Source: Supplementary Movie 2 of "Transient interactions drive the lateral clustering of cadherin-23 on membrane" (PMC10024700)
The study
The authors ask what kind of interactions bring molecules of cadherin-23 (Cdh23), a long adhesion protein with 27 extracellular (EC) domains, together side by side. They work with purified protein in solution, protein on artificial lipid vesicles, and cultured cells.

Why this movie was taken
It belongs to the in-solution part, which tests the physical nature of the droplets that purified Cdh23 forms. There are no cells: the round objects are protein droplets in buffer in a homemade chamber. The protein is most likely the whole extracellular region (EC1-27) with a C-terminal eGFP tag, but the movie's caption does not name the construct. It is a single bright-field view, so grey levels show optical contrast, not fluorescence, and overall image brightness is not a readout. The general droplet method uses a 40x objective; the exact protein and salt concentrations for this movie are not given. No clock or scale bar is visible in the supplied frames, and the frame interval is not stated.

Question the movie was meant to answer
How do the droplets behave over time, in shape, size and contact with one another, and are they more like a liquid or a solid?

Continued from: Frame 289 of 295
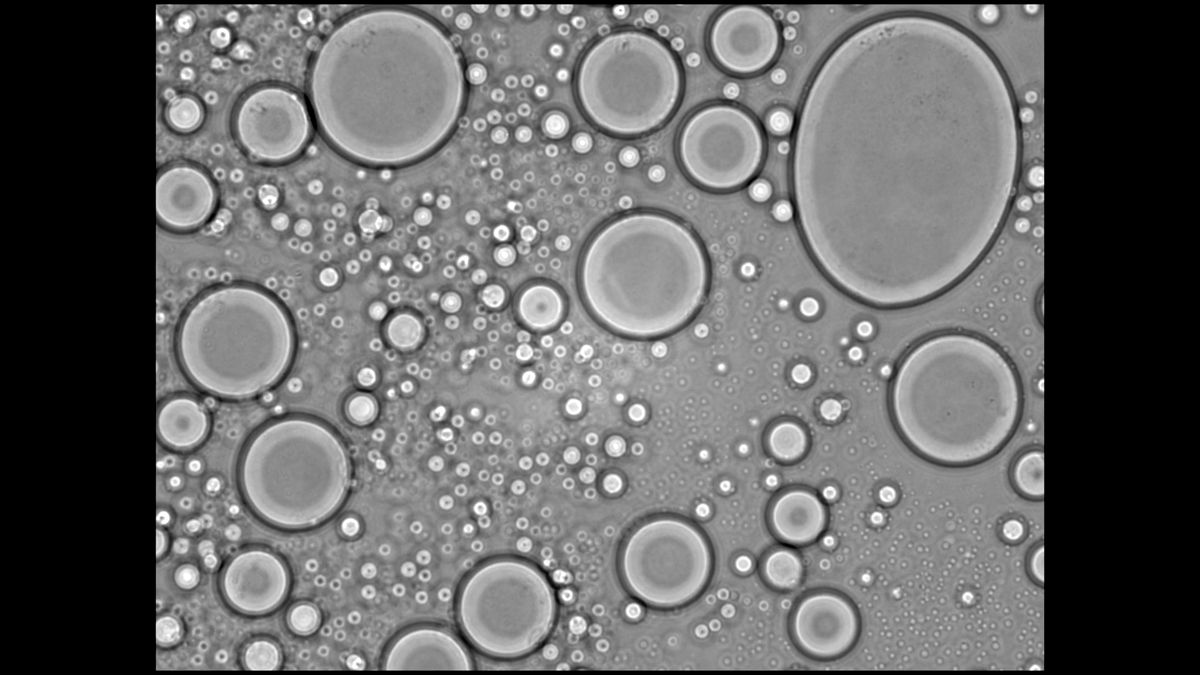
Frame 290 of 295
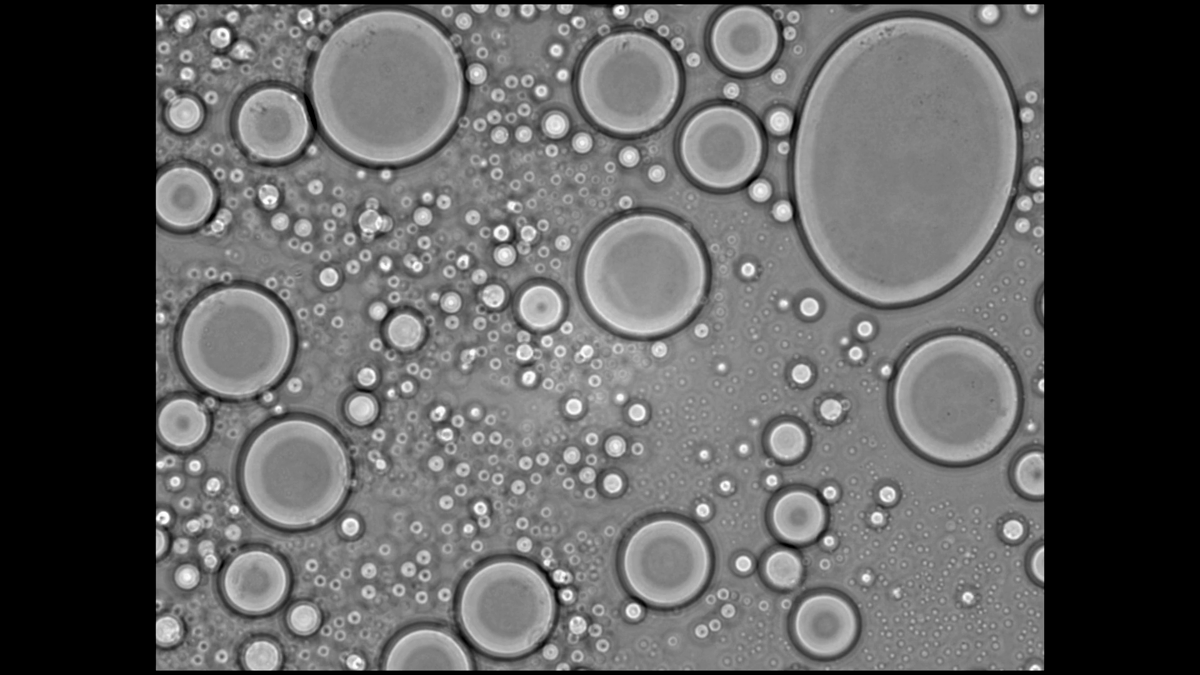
The Cdh23 droplets do not visibly change over this single-frame step: none fuses, grows or rounds up measurably, and the giant stays oval. The picture darkens slightly, by the same proportion in buffer and droplets, so this says nothing about the protein. The giant's remaining relaxation is probably just too slow to show between neighbouring frames, so this stillness is no evidence that the protein has set into a solid.

Droplets in apparent contact also stay distinct, including the large one and its smaller neighbour at the upper left, and the small clusters below them. Buffer films that have not yet ruptured, or separation in depth, could explain this, as a film probably did for the giant pair that waited a long time before merging. Slower hardening of some small clusters can't be excluded, but one step is too short to test it.

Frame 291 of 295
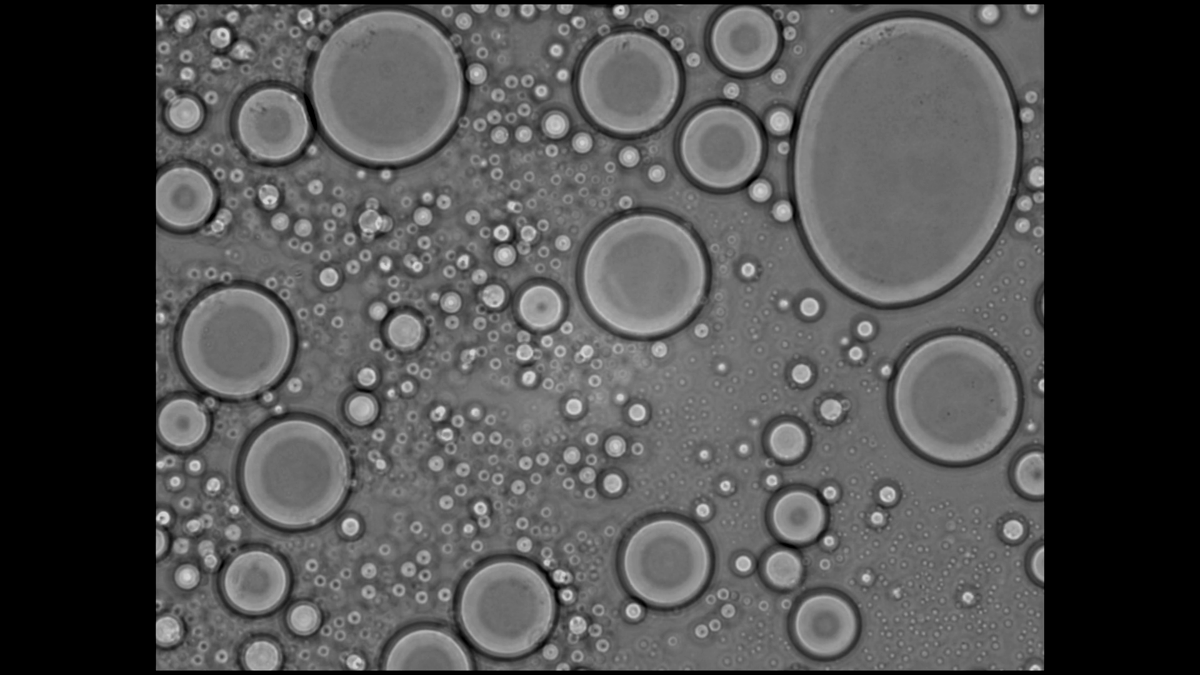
The Cdh23 droplets again show no visible change over this single step. None fuses, grows or shifts measurably, and the giant keeps its oval outline. The whole field dims evenly, buffer and droplets alike, so this comes from illumination or exposure and doesn't mean that protein is dissolving or becoming more concentrated.

The small clusters among the left-hand droplets keep both their arrangement and their internal boundaries. Their members could be liquid droplets still separated by buffer films, droplets stacked at different depths, or protein that has begun to harden, and one step cannot distinguish these. The evidence for a liquid still rests on the earlier fusions and slow rounding.

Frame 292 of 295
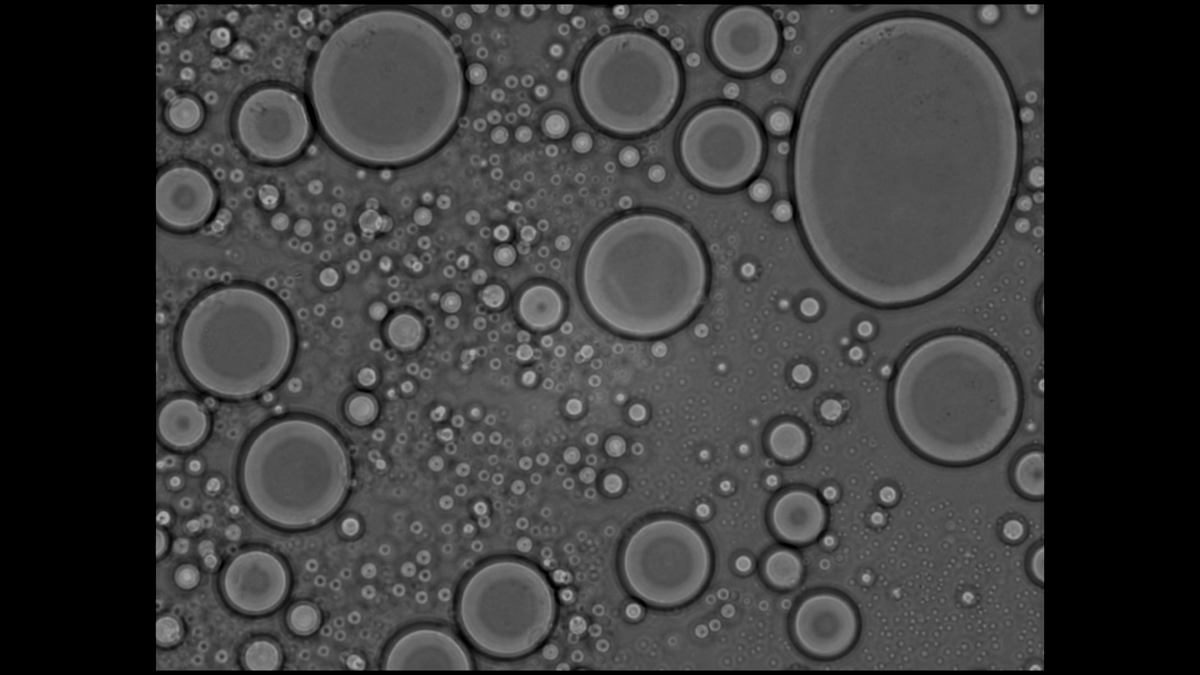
The Cdh23 droplets do not visibly change over this step either: none fuses, grows or moves measurably, and the giant remains oval with its lower end still slightly more pointed than the upper. The further dimming affects buffer and droplets alike, probably a fade-out or a change in illumination, so it says nothing about protein concentration.

The giant's remaining elongation means surface tension should still be pulling it toward a sphere, but too slowly to register between neighbouring frames. The small droplets against its flanks and the one beside its large lower neighbour also keep their own outlines. Each could still fuse later if a buffer film separates them, or may sit at a different depth. One unchanged step cannot tell slow flow from arrest, so the case for a liquid still rests on the earlier mergers and rounding.

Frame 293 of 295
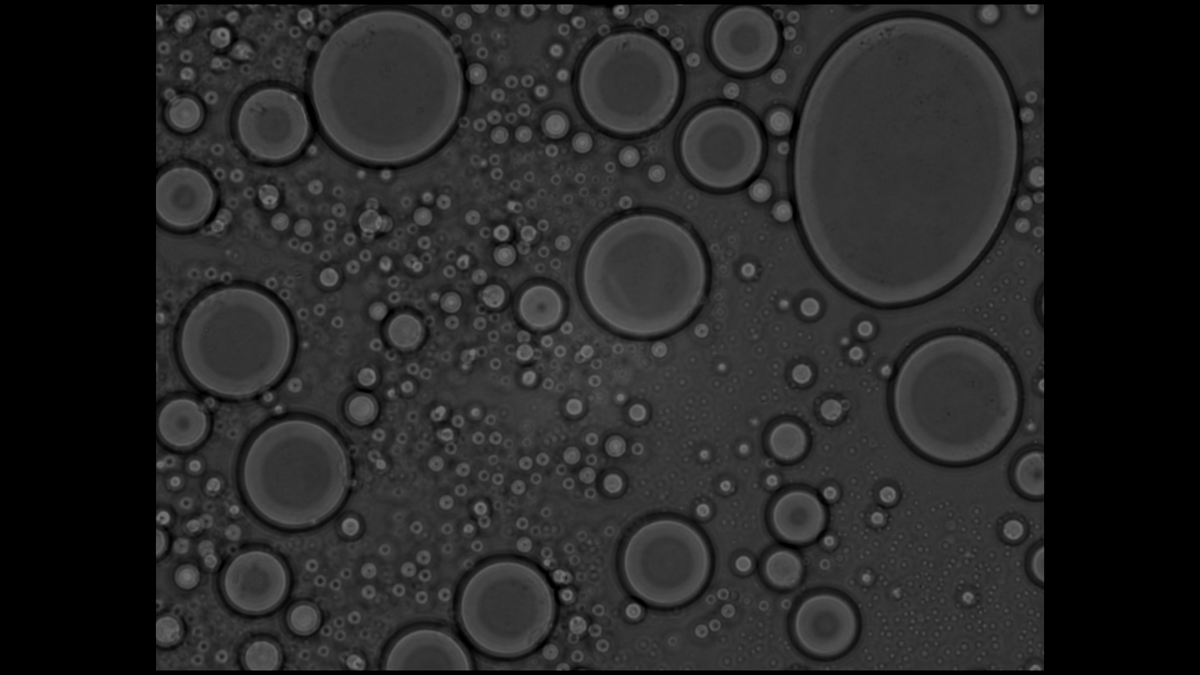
The Cdh23 droplets do not visibly change over this step: none fuses, grows or moves measurably, and the giant is still oval. Buffer and droplets keep dimming together, which now looks like a fade-out at the end of the movie and says nothing about the protein.

The upper-left pair keeps the dark boundary between its members, and the small clusters below them keep their internal outlines. The giant pair held a similar boundary for a long time before fusing, so persistent contact does not by itself mean hardened protein. Whether these particular droplets would merge cannot be judged from a single step.

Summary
Purified Cdh23 forms dense protein droplets in buffer, without membrane or cytoskeleton. Times are frame numbers because the interval is unknown. At frame 9 separation is already advanced, with round droplets across a wide size range. Between 57 and 65 the upper giant fuses with its outer neighbour, and the visible outline is nearly circular by 117. Between 129 and 137 the giant pair fuses after long apparent contact, probably when a buffer film ruptures. The peanut becomes a capsule by 166, a tapered oval by 198 and a broader oval by 289, still about 1.3 times as long as wide. Surface tension probably drives this flow, viscosity slows it, and driving weakens as curvature evens out. A smaller fusion at the lower edge, between 177 and 185, rounds up sooner. Small droplets drift one way, are pushed aside, merge with each other and are probably absorbed by larger ones repeatedly, while most other large droplets hold their size. The final dimming (290 onward) is a fade-out, not a protein change.

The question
The droplets behave as viscous liquids: they fuse, their necks fill and they relax toward round shapes. The movie answers this clearly in kind, but only partly in physical detail. Frames 81 and 117 show one nearly complete merger; frames 141, 166, 198, 234 and 289 show the giant merger, which remains oval. Contact alone does not cause fusion, because the upper-left pair stays separate throughout. Visible growth comes from coalescence. Elasticity isn't excluded: other condensates are viscoelastic and do not always fuse as simple viscous liquids (PMC8514506). Later hardening isn't excluded either, and viscosity or surface tension cannot be obtained without time and length scales. The molecular contacts, including any side-by-side binding, are not shown.

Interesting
1. Fusion delay varies greatly: the giant pair waits until after 129, and the upper-left pair never fuses, although its smaller member probably absorbs a small droplet at about 209–222. That suggests a barrier between the pair, or separation in depth, rather than hardened protein. Surface charge, eGFP or slow film drainage could form such a barrier; condensate surfaces are known to affect stability against coalescence (PMC11053090). The delay is certain; the cause is a guess. Bringing droplets together with optical tweezers, at different salt concentrations and with or without the tag, would test it.

2. Tiny and very large droplets coexist, and isolated large ones barely grow. Exchange through solution may be slow, perhaps because little Cdh23 remains dissolved or surface tension is low. I am fairly confident of the pattern, less of the cause. Longer timed imaging, dilute-phase measurement and fluorescence recovery of whole droplets would test this.

3. Some mottled, composite-looking small droplets are overlaps rather than aggregates. In the stack left of the lower-centre large droplet, one droplet drifts off two stationary ones between 9 and 289, leaving three separate round droplets. Mobile droplets therefore probably lie at a different depth from those held at the glass. I am confident for this stack, less for the other clusters, some of which persist and could include hardened protein. Confocal stacks and photobleaching at different droplet ages would distinguish these.

